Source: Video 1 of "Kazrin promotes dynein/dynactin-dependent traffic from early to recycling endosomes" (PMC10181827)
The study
The authors use CRISPR-Cas9 to make mouse embryonic fibroblasts (MEFs) lacking kazrin, a widely expressed vertebrate protein, put GFP or GFP-kazrin C back into them, and examine endocytic traffic and cell behaviours that depend on it.

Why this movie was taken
It gives examples of individually migrating cells from the migration assay. Cells were plated at low density on Matrigel, then embedded in it, and imaged at 37 °C with a 10x objective, one image every 10 min. Four panels: top left, wild type (WT); top right, kazrin knockout (kazrin KO); bottom left, knockout cells expressing low levels of GFP; bottom right, knockout cells expressing low levels of GFP-kazrin C (labelled GFP-kazrin). The images are grey transmitted-light views (phase contrast according to the methods; the caption says only epifluorescence microscope); no GFP signal is displayed. The red line in each panel appears to be the track of one followed cell. The printed clock runs from 00:00 to 07:00, read as hours:minutes. Scale bar 50 µm.

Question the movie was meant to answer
How do single cells of each of the four types move through Matrigel over several hours?

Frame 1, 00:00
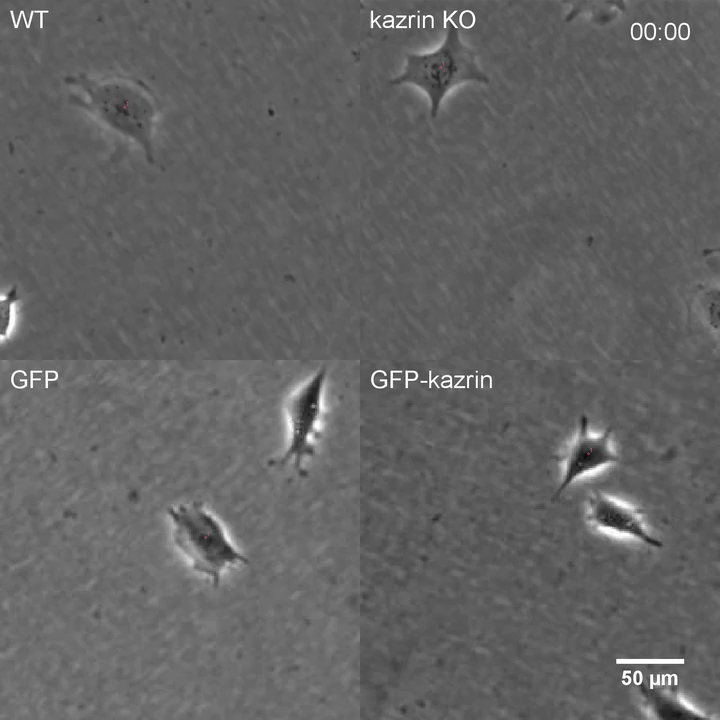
These mouse fibroblasts crawl as single cells through Matrigel, a gel rich in laminin and collagen IV. In fibroblasts generally, actin polymerisation pushes out protrusions, integrins anchor them to matrix, and actomyosin contraction pulls the body forward and frees the rear. Net travel depends on keeping one front dominant. Endocytic recycling is known to help by returning integrins and membrane regulators to the surface, so losing an endocytic factor could disturb persistence as well as speed. The experiment asks whether kazrin loss alters migration and whether GFP-kazrin C, but not GFP alone, restores it.

At the start, all four followed cells are attached and extended, with no visible contact with a neighbour, although the GFP-kazrin cell has one very close by that could influence its path. The WT cell is broadly spread, with a ragged margin at one end and a tapered process at the other, suggesting an axis. The knockout cell is star-shaped, its concave edges strung between about four points, as expected when contractile cortex pulls between anchored tips; no front dominates. The GFP cell bears several short spikes, and the GFP-kazrin cell is compact with one long process. Stronger phase halos suggest these last two are thicker. Shape alone cannot yet reveal direction or a genotype effect.

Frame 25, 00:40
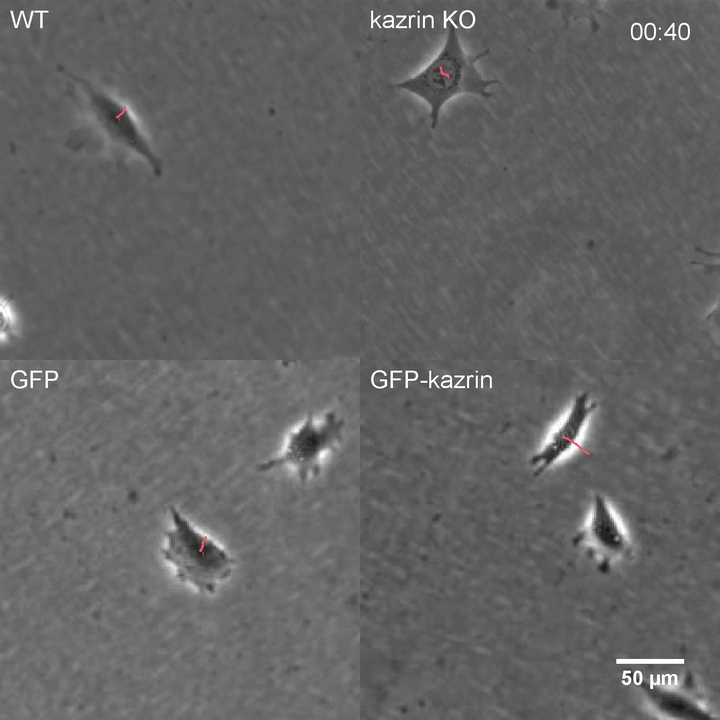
Three of the four cells reorganise their protrusions, and the body moves farthest in the GFP-kazrin cell, about 20 µm, mostly in the first 30 minutes. This cell withdraws its long process, then stretches into a spindle with forked ends while the body shifts sideways, away from its neighbour. The neighbour also withdraws its tail and spreads spikes on its far side; mutual avoidance is possible, but no contact is visible.

The WT cell narrows its body into a spindle along its earlier axis, probably through actomyosin contraction, yet from 00:10 it keeps a faint sheet with dark-tipped lobes along one flank. Its body moves about 10 µm across its axis, toward that flank, so the sheet is probably its front and the long axis is not its direction of travel. The GFP cell gathers one end into a tapered tip and spreads a spiky margin on the side toward which it shifts, suggesting a front.

The knockout cell stays star-shaped. One corner splits into fine branches and another lengthens slightly, but the body barely moves, consistent with opposing anchored tips balancing. The GFP cell also lacks kazrin yet moves more, so cell-to-cell variation could explain these differences.

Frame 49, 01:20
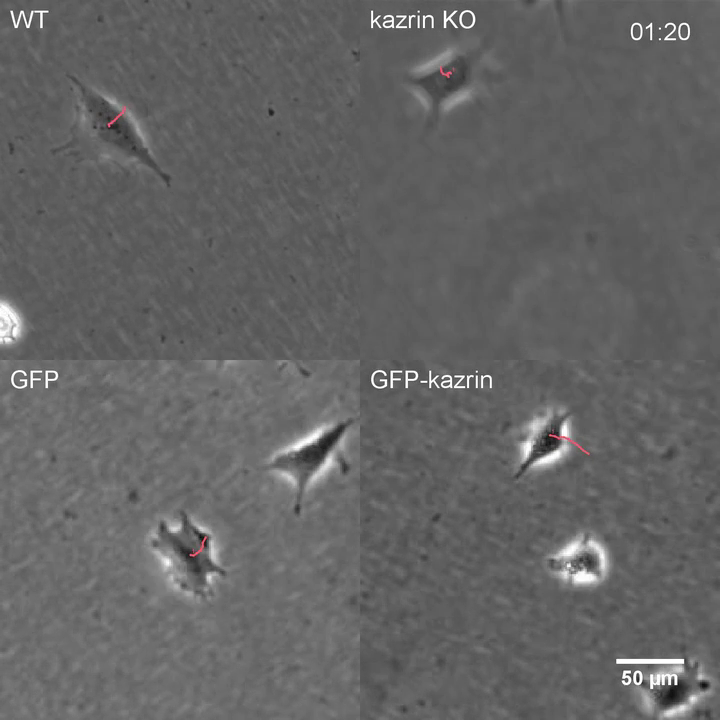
The WT and GFP-kazrin cells keep travelling the way they began, each adding about 10 µm, broadside to their long axes. The WT cell sharpens its lateral front into fine processes and a thin margin on the side it moves toward, while its opposite edge stays smooth, as expected if actin-driven protrusion is confined to one flank. The GFP-kazrin cell slows, resolves its forked ends into tapered tips, and late in the interval puts out small ragged protrusions on its advancing side.

The GFP cell turns and moves only about 7 µm. Its tapered tip gives way to spikes around much of its edge, weakening the earlier suggestion of one front. The knockout cell creeps about 5 µm toward its branched corner, whose fingers are still extended at 01:10; focus loss then hides its fine edges. Small backward steps in its track come from vertical jitter of that field, not from the cell doubling back.

The neighbour of the GFP-kazrin cell contracts, rounds up and begins respreading within about 10 minutes, still as one cell. That suggests transient loss of adhesion rather than completed division.

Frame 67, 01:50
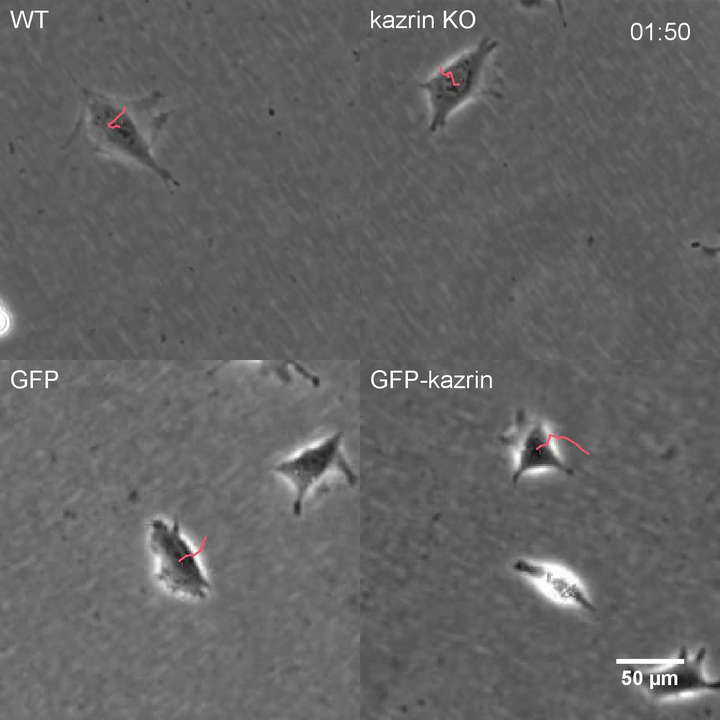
The WT cell loses its lateral front and reverses. By 01:40 it spreads thin lobes from its formerly smooth edge, the fine processes on the old front shrink, and the body drifts back about 8 µm. That front was therefore short-lived, probably because protrusive actin activity shifted to the opposite side.

The knockout cell shifts another 6–8 µm as it draws in one corner and stretches two opposite arms. The branched corner has spread into a thin sheet with dark tips along the flank between those arms, and the body moves toward it. The star is resolving into an elongated cell with one protrusive side, which weakens any reading of it as simply immobile.

The GFP cell retracts most spikes and moves about 10 µm broadside, with a ruffled leading edge and a smoother rear. The GFP-kazrin cell turns and covers about 14 µm, swapping one tapered tip for another; its ragged protrusions lie to one side of its new path.

Its neighbour elongates into a single spindle, further supporting transient retraction over division. Speeds now overlap, so persistence over hours will be more informative.

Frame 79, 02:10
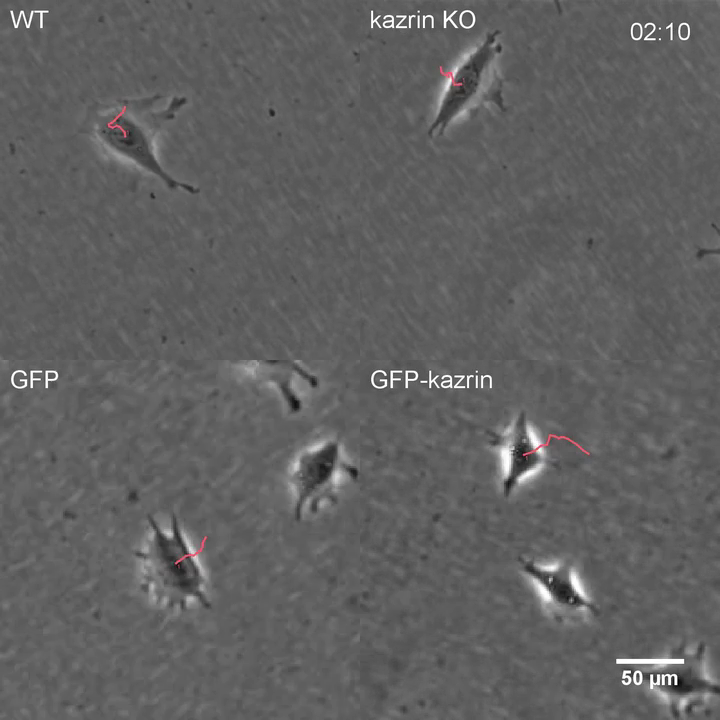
The WT cell now moves along its long axis instead of across it, having realigned its front with its shape. Its tapered process lengthens by about 15 µm and the body follows by about 10 µm, while lobes and fine processes at the opposite end withdraw. This looks like protrusion ahead with retraction behind, though a forked side branch persists and could still compete.

The knockout cell withdraws another corner and stretches into a spindle nearly 90 µm long, while its body moves about 5 µm broadside, toward the thin, dark-tipped sheet it keeps on one flank. The two ends probably anchor it against each other, so the long axis is not a direction of travel; the flank sheet is the better candidate for a front.

The GFP cell also slows, as spikes grow from one end and along its former leading margin. Its weaker halo suggests flattening. The GFP-kazrin cell advances about 10 µm by drawing in its trailing corner, probably through contraction and rear release, and becomes a spindle moving broadside. Its neighbour flattens and respreads as a single cell.

Both kazrin-lacking cells lag here, but two cells over 20 minutes cannot establish a genotype effect.

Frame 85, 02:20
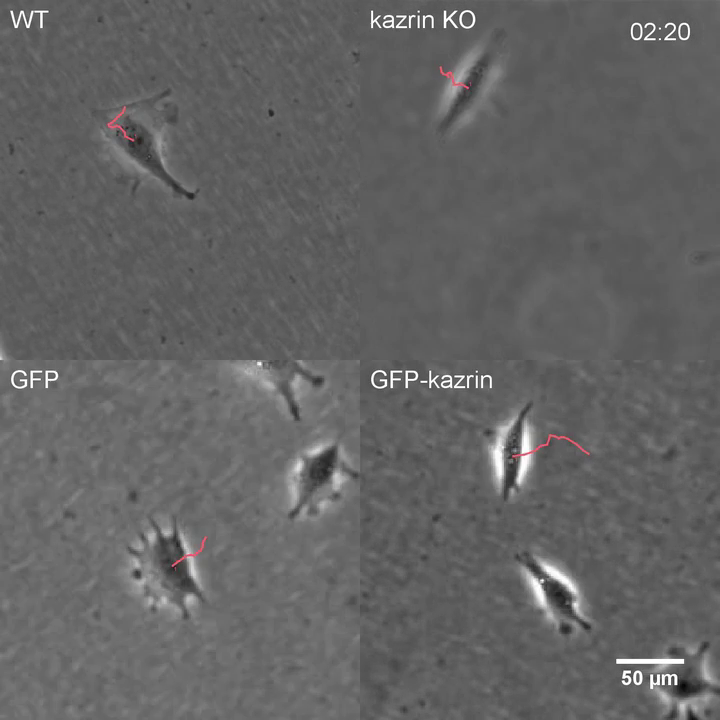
The GFP-kazrin cell finishes releasing its rear. The trailing corner, still present at 02:10, is now gone, and the body advances about 8 µm as a slimmer spindle roughly 70 µm long. Its protrusions on the advancing side shrink to a small knob, so this step probably owes more to contraction and detachment behind than to new extension ahead.

The WT body moves about 6 µm toward its tapered process, whose tip barely advances. That suggests the tip is holding as an anchor while the body is hauled up to it; the trailing branch now ends closer to the body, joined to it by a thin sheet.

The knockout cell shifts about 4 µm broadside, supporting the view that its long axis is not its travel direction; defocus hides whether its flank sheet persists. The GFP cell barely moves but fans spikes along one margin opposite a smooth edge. It has regained a front-rear asymmetry without yet converting it into travel.

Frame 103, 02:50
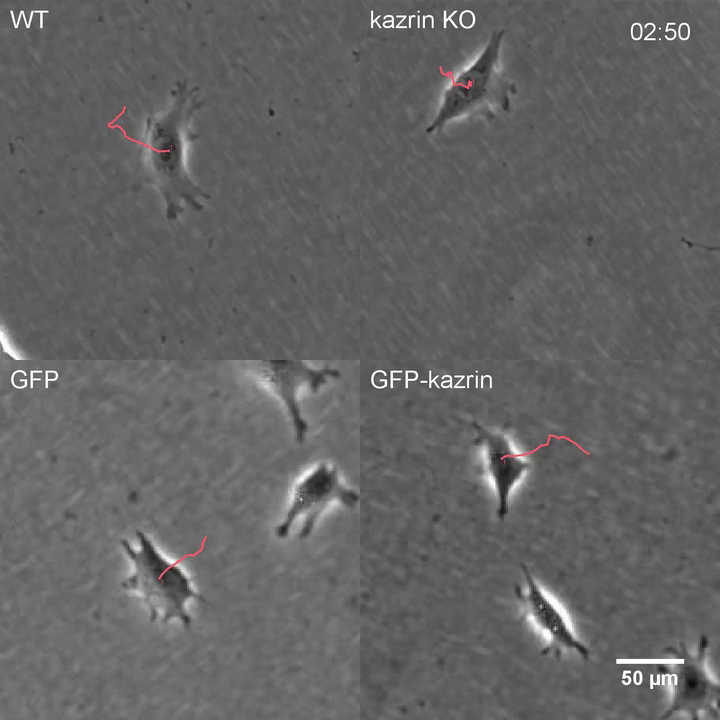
The WT cell makes the largest move of this interval, about 27 µm, once its rear lets go. Its trailing sheet and corner thin, then withdraw, and the body advances fastest between 02:30 and 02:40, as expected if actomyosin tension is released by de-adhesion. Its leading tip forks and splays rather than staying dominant, and by 02:50 the body lies broadside between two lobed ends.

The GFP cell now turns its asymmetry into travel, moving about 12 µm toward its spiky margin with the smooth edge behind. Lack of kazrin therefore does not prevent polarised movement in this cell.

The GFP-kazrin cell swaps tips again: the knob on its advancing side grows into an arm while the neighbouring old tip retracts. Thus the shrinking protrusion noted earlier was not a spent front. The body gains only about 8 µm, and a new corner forms behind it.

The knockout cell, back in focus, still carries its flank sheet, which thickens into a ruffled lobe as the cell broadens. It has little net displacement; its anchored ends probably still resist that pull.

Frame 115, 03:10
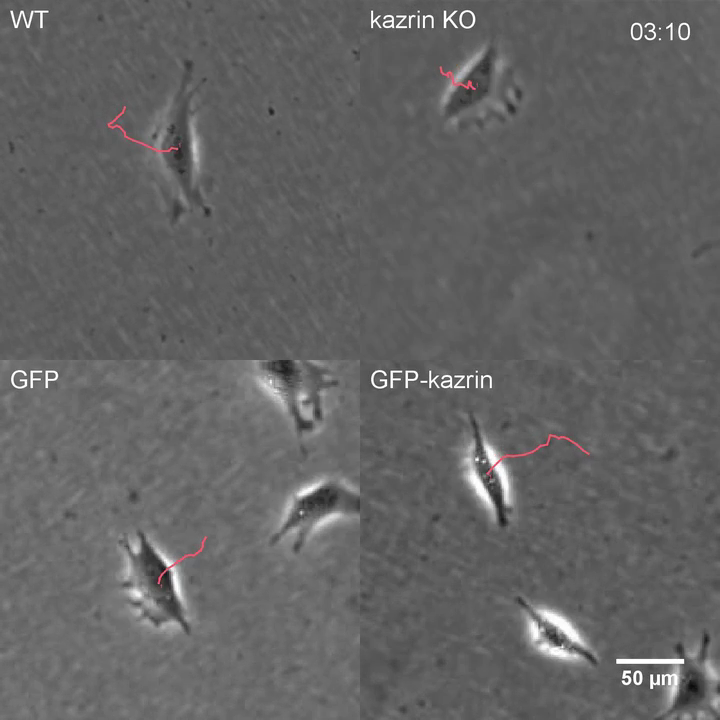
The GFP-kazrin cell covers the most ground, about 16 µm, by repeating its earlier cycle of stretching and releasing. The rear corner that formed by 02:50 is gone by 03:00, when the body has already made most of its move. It then slows as a slim spindle with a stronger halo, consistent with contraction and reduced spreading. Its neighbour also loses its flank spikes and becomes more compact.

The knockout cell shortens from about 90 to 60 µm as first one tapered end and then the other draws in, while the lobe on its flank spreads into a broad, ragged fan. This supports the idea that those ends were restraining it, although the body gains only a few micrometres and slight defocus blurs its edges. The tension may now be resolving into a front.

The WT cell slows to about 6 µm; its splayed ends narrow into a spindle over 100 µm long. The GFP cell keeps its protrusive flank but nearly stalls, moving about 4 µm. Polarity again does not guarantee travel.

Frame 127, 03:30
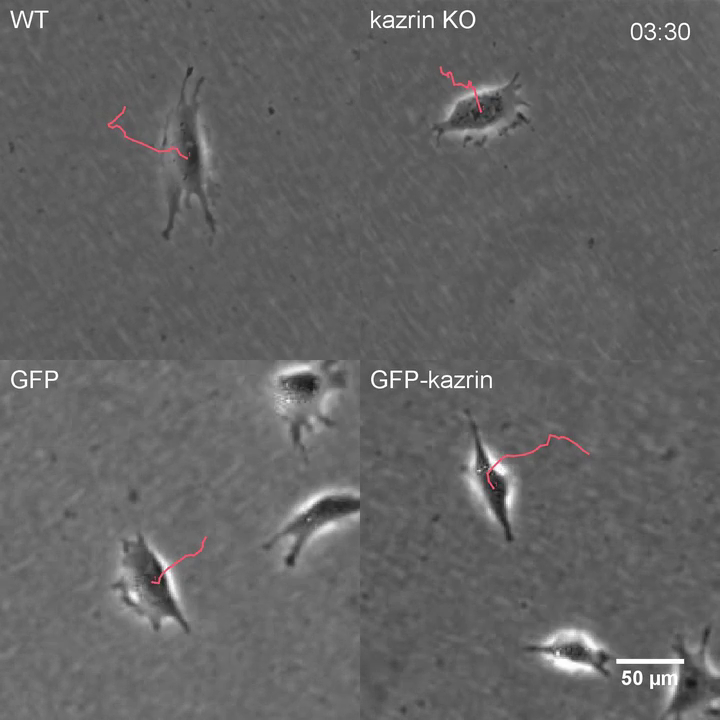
The knockout cell finally turns its fan into a front: its body advances about 15–18 µm into the ragged margin, its largest move so far, with the larger step in the first 10 minutes. That step follows directly on the withdrawal of its long ends. Its spindle swings round and the opposite edge follows smoothly, with no long anchors left to oppose it. This supports the idea that tethered ends had been restraining it, and shows that a cell without kazrin can still generate effective traction.

The GFP-kazrin cell abandons its broadside path and turns to move about 11 µm along its axis. The leading tip extends first, by 03:20, then the body follows while the rear tip stays put and stretches into a thin tail. Its course now bends toward the neighbour's side, so continued avoidance looks less likely.

The WT cell keeps its heading for about 10 µm, still broadside, although both ends split into paired prongs that may tether it. The GFP cell drifts only about 6 µm despite its persistent protrusive flank.

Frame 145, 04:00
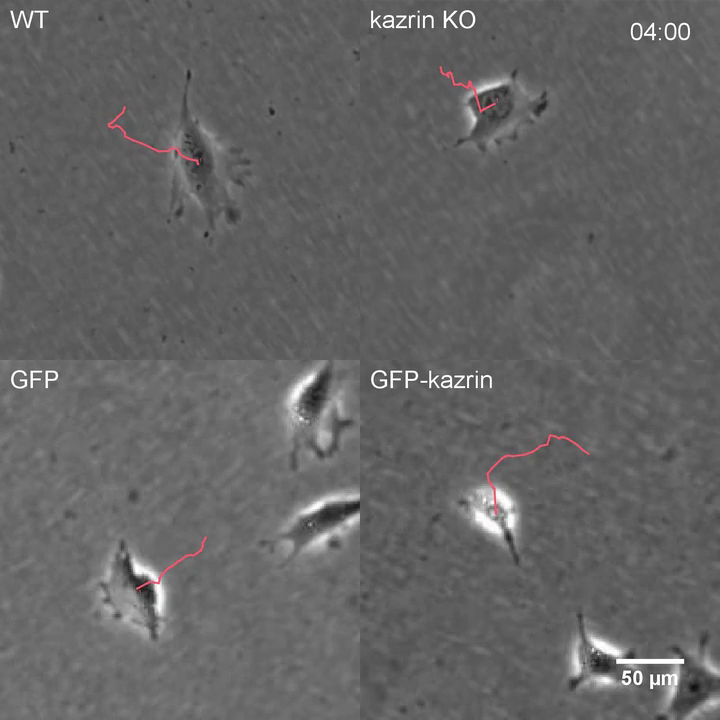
The GFP-kazrin cell makes its biggest step in a while, about 19 µm, when its rear tail lets go. The tail shortens from 03:30 to 03:50 while the body stays put and small flank protrusions come and go. By 04:00 the tail is gone, and body and leading process have moved forward together. The body is now rounder with a strong halo, consistent with contraction and lost adhesion. Mitotic rounding is possible, but the retained process favours rear release. The neighbour briefly rounds and respreads again as one cell, extending a process toward it, further against avoidance.

The knockout cell keeps its ruffled flank but shifts the emphasis to one lobed end of it. The opposite arm retracts after 03:50, and the body turns and moves about 10 µm toward that lobe, so letting go at one end again seems to free it. The GFP cell holds its heading for about 12 µm, spreading a thin sheet ahead of a thick rear, so both kazrin-lacking cells sustain a protrusive side here. The WT cell gains about 10 µm as its prongs give way to a fingered lateral front.

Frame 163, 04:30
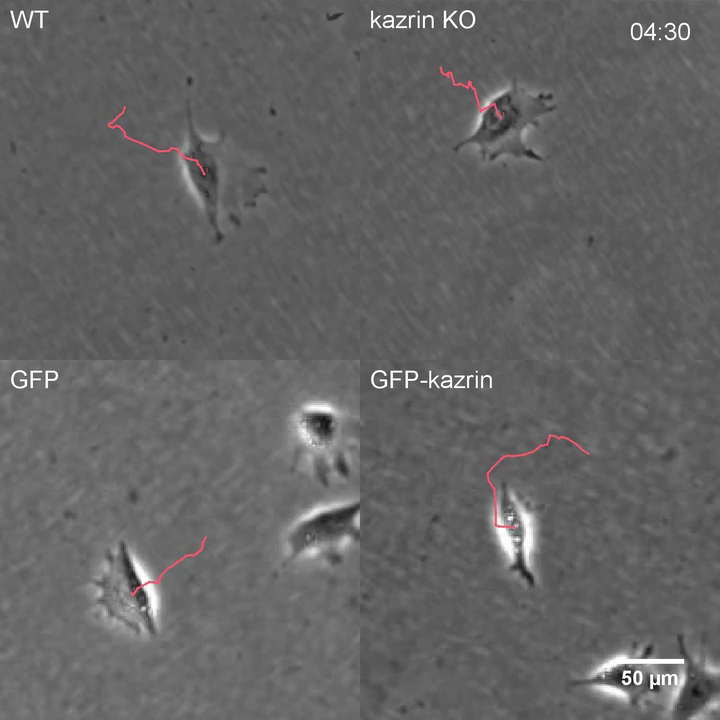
The GFP-kazrin cell respreads after its rear release, elongating again without dividing, which argues against mitotic rounding. Its body advances about 10 µm by 04:10, then pauses as the rear puts out two short, blunt lobes. Within the next 10 minutes these give way to one tapered end, while the leading process extends, forks, and the body shifts roughly 13 µm sideways into line with it. Probably the established adhesion site won over the competing rear protrusions. The neighbour withdraws the process pointing at this cell by 04:10, so that process is weaker evidence against avoidance than I suggested.

The WT and GFP cells now share an organisation: a broad, thin, fingered sheet ahead of a slim body with a smooth rear. Both keep roughly their headings, gaining about 9 and 6 µm, so kazrin loss has not prevented a sustained front in the GFP cell. The knockout cell advances about 8 µm as its ruffled side splits into several separate arms, while the edge behind stays smooth between two short corners. The arms make it look like a star again, but most lie on the advancing side, so they may be parts of one front rather than anchors pulling against it.

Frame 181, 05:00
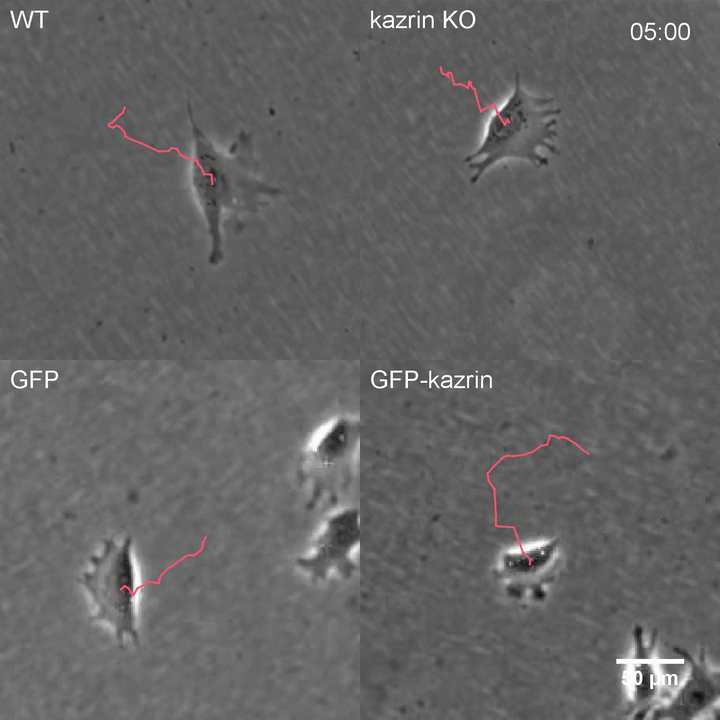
The GFP-kazrin cell repeats its stretch-and-release cycle, then builds a different kind of front. Its rear end lets go by 04:40 and the body jumps about 20 µm along the leading process, shortening under a strong halo. This fits actomyosin recoil toward a front that stays anchored. Over the next 20 minutes it gains only about 10 µm as it pivots broadside and spreads a thin margin with dark lobes ahead of a smooth rear. Its neighbour, still distant, draws back again into a spiky, compact shape, then extends a new process.

The knockout cell's separate arms merge into a broad fan with fingered edges opposite a smooth rear, supporting the view that they were an emerging front. It has gained only about 5 µm so far. The GFP cell keeps its fan and moves about 9 µm. The WT cell gains about 10 µm while flattening, but its sheet concentrates into a long, pointed extension and one body end lengthens, perhaps competing for direction.

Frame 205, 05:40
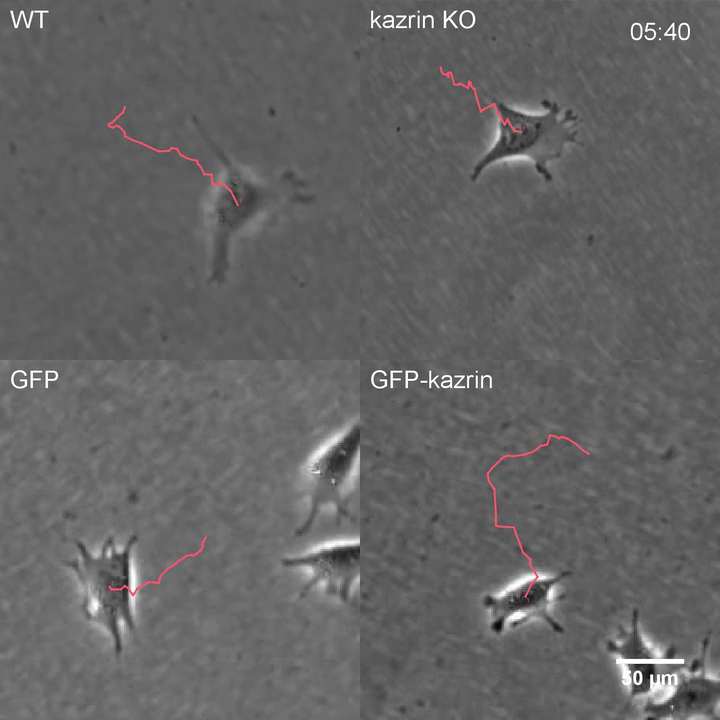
The GFP-kazrin cell turns its new lateral front into sustained travel, moving about 24 µm. By 05:20 its body stretches into a spindle behind the lobed margin. Its ends then shorten while the margin resolves into separate arms with dark tips, and the body keeps advancing at about 8 µm per 10 minutes. Probably the arms are anchored at these tips and bear traction, so this stretch of travel does not need a sudden rear release.

The WT cell also gains about 24 µm. Its pointed extension broadens into a lobed tip by 05:10, and the body moves along a line between that tip and the long side arm, as if both pull, while the opposite process thins. Focus drift from 05:20 hides finer edges.

The knockout cell advances about 12 µm into its fan, confirming it as a front, though two long trailing arms probably still restrain it. The GFP cell slows after gaining about 9 µm: its thin sheet breaks into spikes on several sides, so its persistent front is weakening.

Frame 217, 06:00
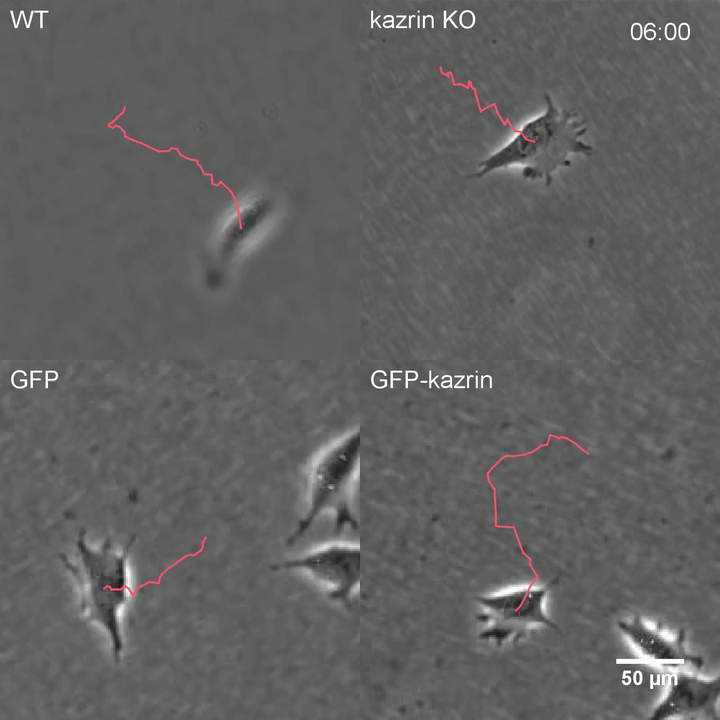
The GFP-kazrin cell keeps moving, about 7 then 5 µm per 10 minutes, by renewing its front and peeling off its rear. Dark patches between its front arms at 05:50 become a lobed margin by 06:00, probably a thin sheet replacing the separate arms. Behind, a blunt-tipped process shrinks to a faint thread, which looks like a retraction fibre left as adhesions let go. Rear release therefore continues, but without the earlier jumps.

The WT cell gains about 17 µm, most of it after 05:50, as its broad body narrows to a slim spindle. This fits detachment of the side arm followed by contraction, though strong defocus could hide thin processes.

The knockout cell advances steadily, about 12 µm, into its fingered fan. One trailing corner has withdrawn into a smooth edge while the other remains a tapered tail, so it now has a clearer front and rear. The GFP cell nearly stalls, gaining about 3–4 µm with spikes still in place and one end drawn into a tail.

